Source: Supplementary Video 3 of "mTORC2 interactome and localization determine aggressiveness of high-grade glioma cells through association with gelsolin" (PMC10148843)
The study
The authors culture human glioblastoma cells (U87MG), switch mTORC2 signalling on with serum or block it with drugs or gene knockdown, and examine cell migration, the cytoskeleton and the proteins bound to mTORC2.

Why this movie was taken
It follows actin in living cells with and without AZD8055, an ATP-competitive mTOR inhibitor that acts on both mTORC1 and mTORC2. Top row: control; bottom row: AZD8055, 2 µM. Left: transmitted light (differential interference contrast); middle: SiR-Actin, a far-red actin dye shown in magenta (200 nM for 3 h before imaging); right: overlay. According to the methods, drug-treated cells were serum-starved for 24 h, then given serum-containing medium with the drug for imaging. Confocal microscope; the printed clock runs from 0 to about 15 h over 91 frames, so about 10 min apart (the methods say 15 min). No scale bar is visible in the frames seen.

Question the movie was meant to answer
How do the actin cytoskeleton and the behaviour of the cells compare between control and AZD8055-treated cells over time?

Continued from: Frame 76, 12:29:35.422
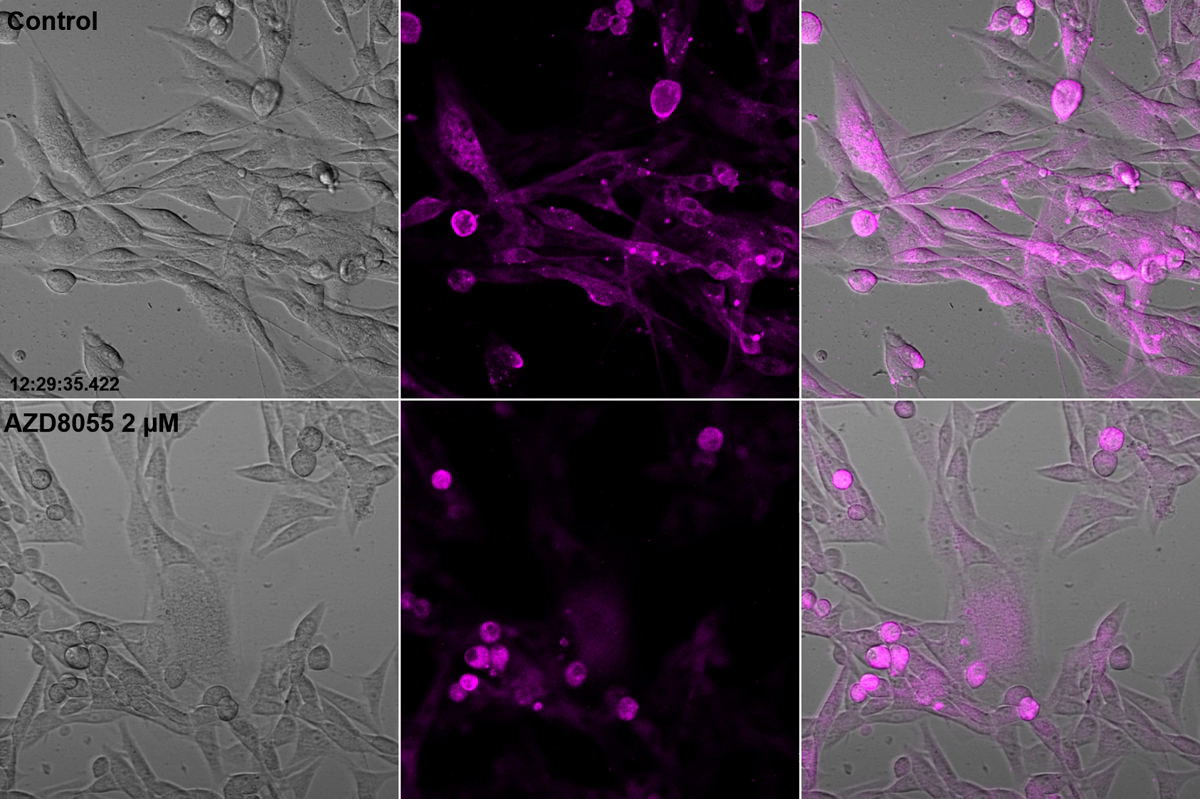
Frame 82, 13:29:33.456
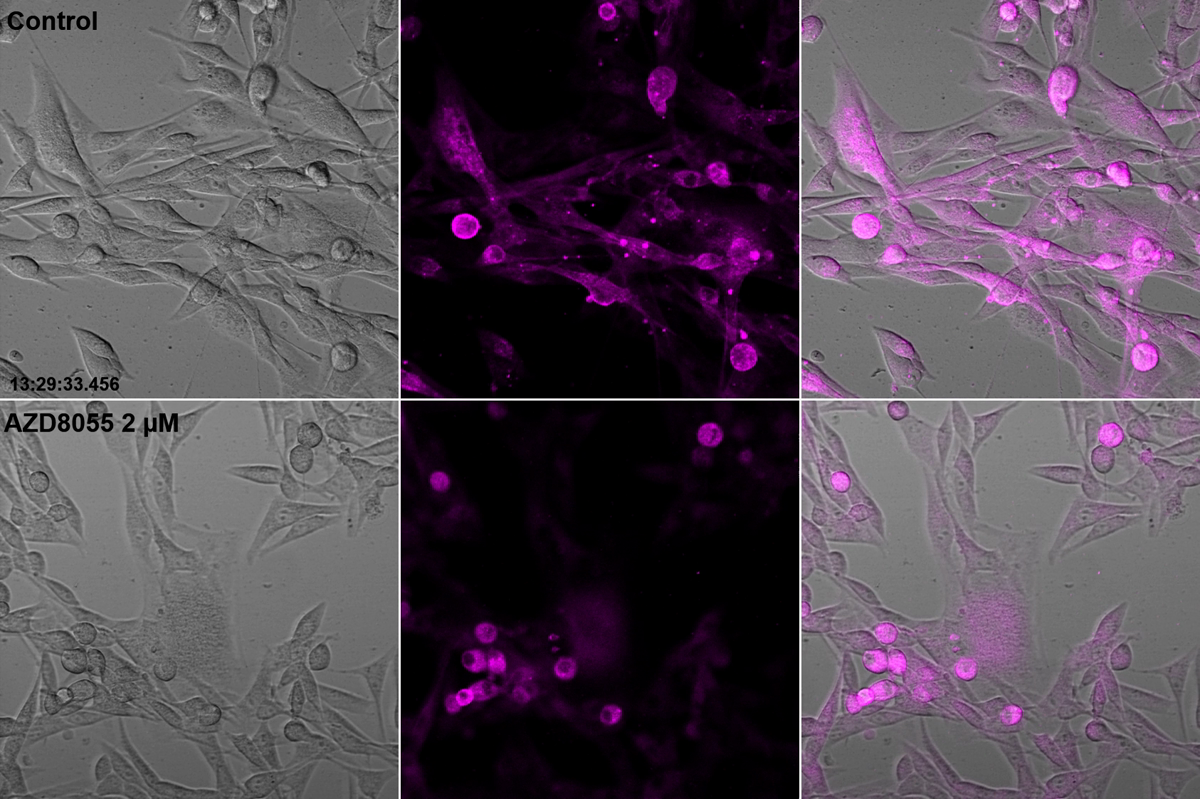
Control cells again switch between gripping and rounding. Near the lower cluster, a spindle cell shortens to a lemon shape by 12:59 and is a sphere with strong cortical F-actin by 13:09, probably mitotic entry. The left-strand sphere stays whole about 80 min after rounding. The larger upper sphere instead extends a blunt tail from 12:59 and its cortex becomes uneven, still without dividing about 280 min after rounding. It may be re-adhering after failed mitosis, or it was never mitotic. At the lower left, the newcomer loses most of its F-actin cap within 10 min and lies as a smooth spindle along its neighbour, as expected if its rear relaxed once it had caught up. A round cell below the left strand also tapers, while a lower-strand cell pushes out an actin-rich, jagged edge.

Under AZD8055, most cells barely change: clumped spheres keep their cortical rings and the giant cell stays put. By its base, the two probable daughters behave differently: one dims and settles into a low dome, already spreading, while its sister stays a compact sphere with bright cortical F-actin through 13:29. Both cells persist, which supports division rather than death.

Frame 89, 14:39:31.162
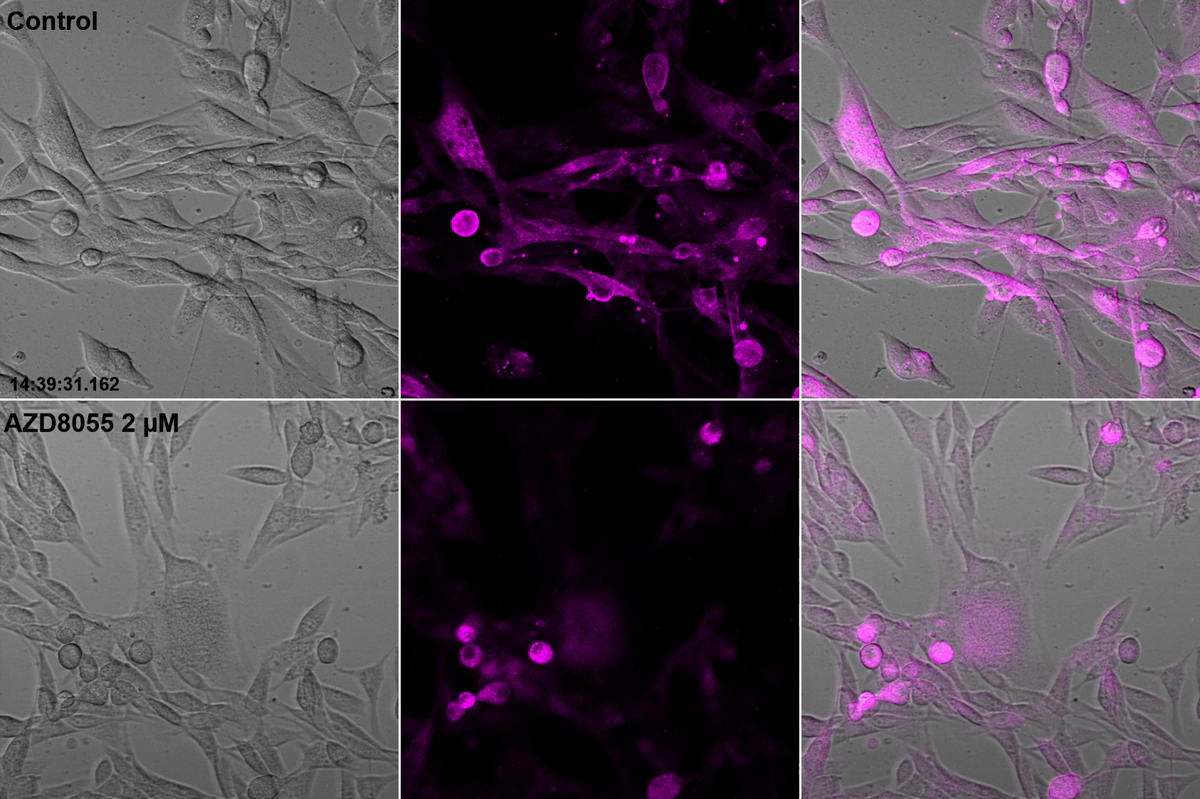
Control cells that look rounded are following different paths, and not all fit a normal mitosis. The compact body right of centre, which lost its even cortex at 11:59, has still not respread; its F-actin opens into two bright lobes by 13:39, and by 14:19 these have drawn back into one. That suggests blebbing, failed cytokinesis or two daughters pressed together. The left-strand sphere is still whole about 150 min after rounding and the lower-cluster one about 90 min. The larger upper sphere lengthens into a pear with a pinched, bulb-tipped tail as its cortical actin dims, favouring re-adhesion without division. Of the two cells at the lower left, one draws in and carries an F-actin rim by 14:09 while the other stays spread with F-actin puncta.

Under AZD8055, re-adhesion continues: the round daughter below the giant cell loses its bright ring from 13:39 and is flat by about 14:09, nearly two hours after cleavage, and the upper-left sphere fades by 13:59, leaving flat cells there. The upper-right sphere sprouts small blebs at 14:29 and its F-actin collapses to one side at 14:39, perhaps asymmetric contraction. An actin-rich round cell appears at the lower edge by 14:19, rounding or moving in. The giant cell stays put.

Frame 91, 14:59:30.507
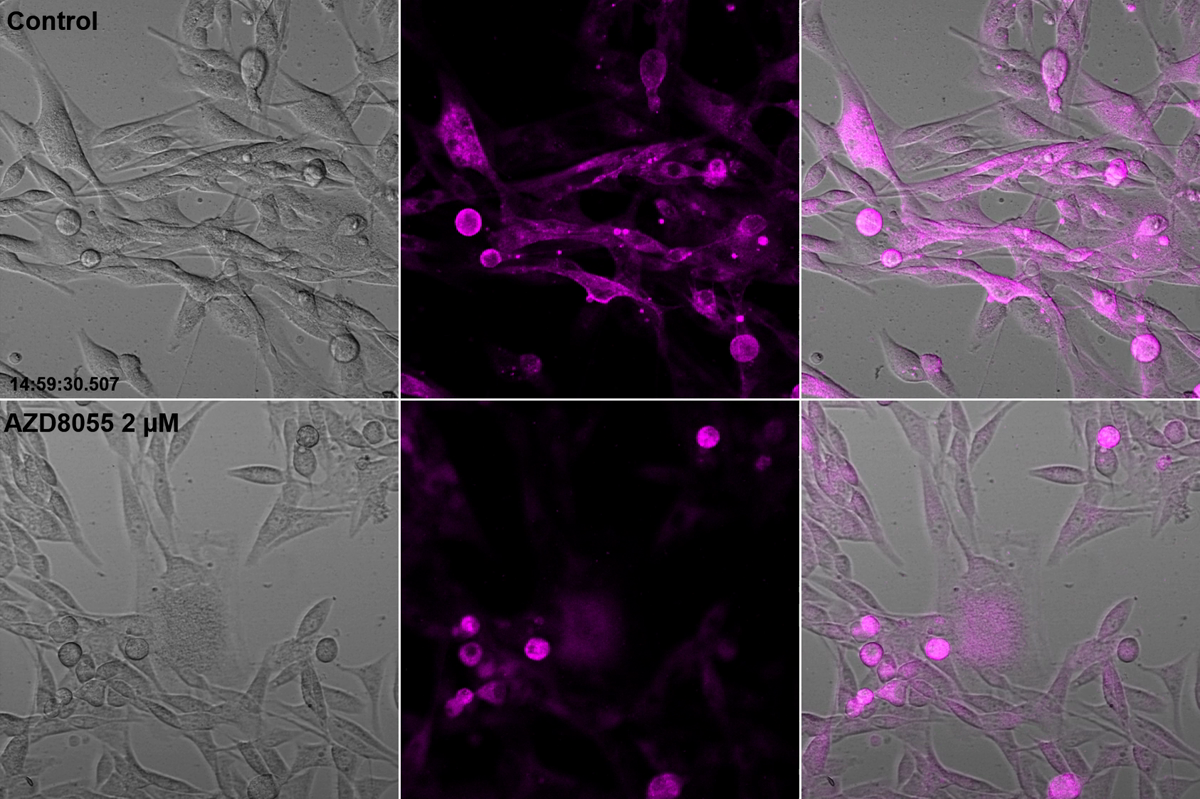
Round cells in both conditions keep remodelling their cortex as the movie ends. Under AZD8055, the upper-right sphere's one-sided F-actin has spread back around the cell by 14:49 and it is compact at 14:59, so the asymmetry and small blebs were transient, not a collapse into death. The drug-treated clump's spheres and the giant cell stay put.

In the control, the rounded member of the lower-left pair shifts to one end of its spread neighbour, keeping its F-actin rim; with no further change it may be contracting, detaching or preparing to divide. The left-strand and lower-cluster spheres remain whole about 170 and 110 min after rounding.

Over 15 h, drug-treated cells could spread, contract and divide, but their bodies moved less than controls. In cell-covered areas their median SiR-Actin signal ends at about half the control's, perhaps from less F-actin, though focus, display scaling and dye uptake also matter. Different starting states and single fields limit the comparison.

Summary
U87MG cells alternate between gripping the substrate and rounding up: adhesions and actin support spreading, while cortical actomyosin tension rounds the cell. Control cells are already spread at 00:00. By about 04:09 they form long, aligned strands, which they keep remodelling until 14:59. Many round up as F-actin concentrates at the cortex and then divide: the first by 00:49, then around 01:39, 02:09, 02:59, 03:09 (with a visible furrow), 04:39, 04:49, 04:59, 06:49 and 08:59. Daughters begin respreading after anything from 20 minutes to about four hours.

AZD8055-treated cells begin mostly round and clumped. Many have flattened by 04:09, and most are spindles or polygons by 06:59; cell-covered area grows from about 40% to 70% of the field, against about 50% to 80% in the control. Both mTOR complexes are therefore dispensable for this spreading if the drug is acting as expected. The giant cell loses its long process at about 02:30, flattens and then stays put. Treated cells also divide, probably about eight times: near 04:29, 05:19, 07:59, 09:19, 09:29, 09:39, 11:19 and 12:19. Without a DNA marker, divisions rest on one sphere becoming two smooth cells.

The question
The movie answers this partly. Both populations keep remodelling actin, rounding, dividing and respreading. The clearest differences are motion and signal. In the first hour both move about equally; from then on the median displacement between frames is roughly 30–45% lower under AZD8055, and fast-moving areas are scarcer. The study's gap-closing movie, at 1 µM, agrees: controls advance and treated cells hardly do. SiR-Actin over cell-covered areas more than doubles in the control during the first four hours, whereas treated cells end at about half the control level. Their rounded cells keep bright cortical F-actin, while spread ones look dim and blurred (11:29, 14:59). Another ATP-competitive mTOR inhibitor thinned peripheral actin and slowed migration in related glioblastoma cells [PMC4489161], but here a focal plane above flat cells, unequal dye uptake or display scaling could mimic less actin. Different starting states, single fields and dual mTORC1/2 inhibition prevent a firm conclusion, especially about mTORC2.

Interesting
First, treated cells divide promptly, about 20–40 minutes after rounding, whereas control cells take from 10 minutes to three hours, and one control sphere re-adheres after over four hours without visibly dividing. Migration and mitotic contraction may thus depend on mTOR differently; moderate confidence in the timing, low in the cause, with so few cells. In HeLa cells, SiR-Actin slowed migration and caused abnormal blebbing but did not significantly change division times [PMC12684325], so the dye alone is a weak explanation for the slow mitoses. Image a histone reporter with and without dye and drug.

Second, the drug-treated giant cell changes from round to a broad sheet that looks coarsely granular by 11:29–14:59. It may be polyploid, with vacuoles or autophagic compartments, as mTOR inhibition promotes autophagy elsewhere; low confidence, since focus matters. A very large cell also appears in the untreated field of the study's microtubule movie, so its size need not come from the drug. Stain DNA, and image LC3 and lysosomal markers in z-stacks.

Third, treated cells recover from initial rounding while the drug should still be present. They may need time to adhere, adapt through mTOR-independent signalling, or regain mTOR activity; confident in the recovery, not its cause. Compare matched plating and starvation with vehicle, measure phospho-AKT and phospho-S6 over time, and add drug to already spread cells.

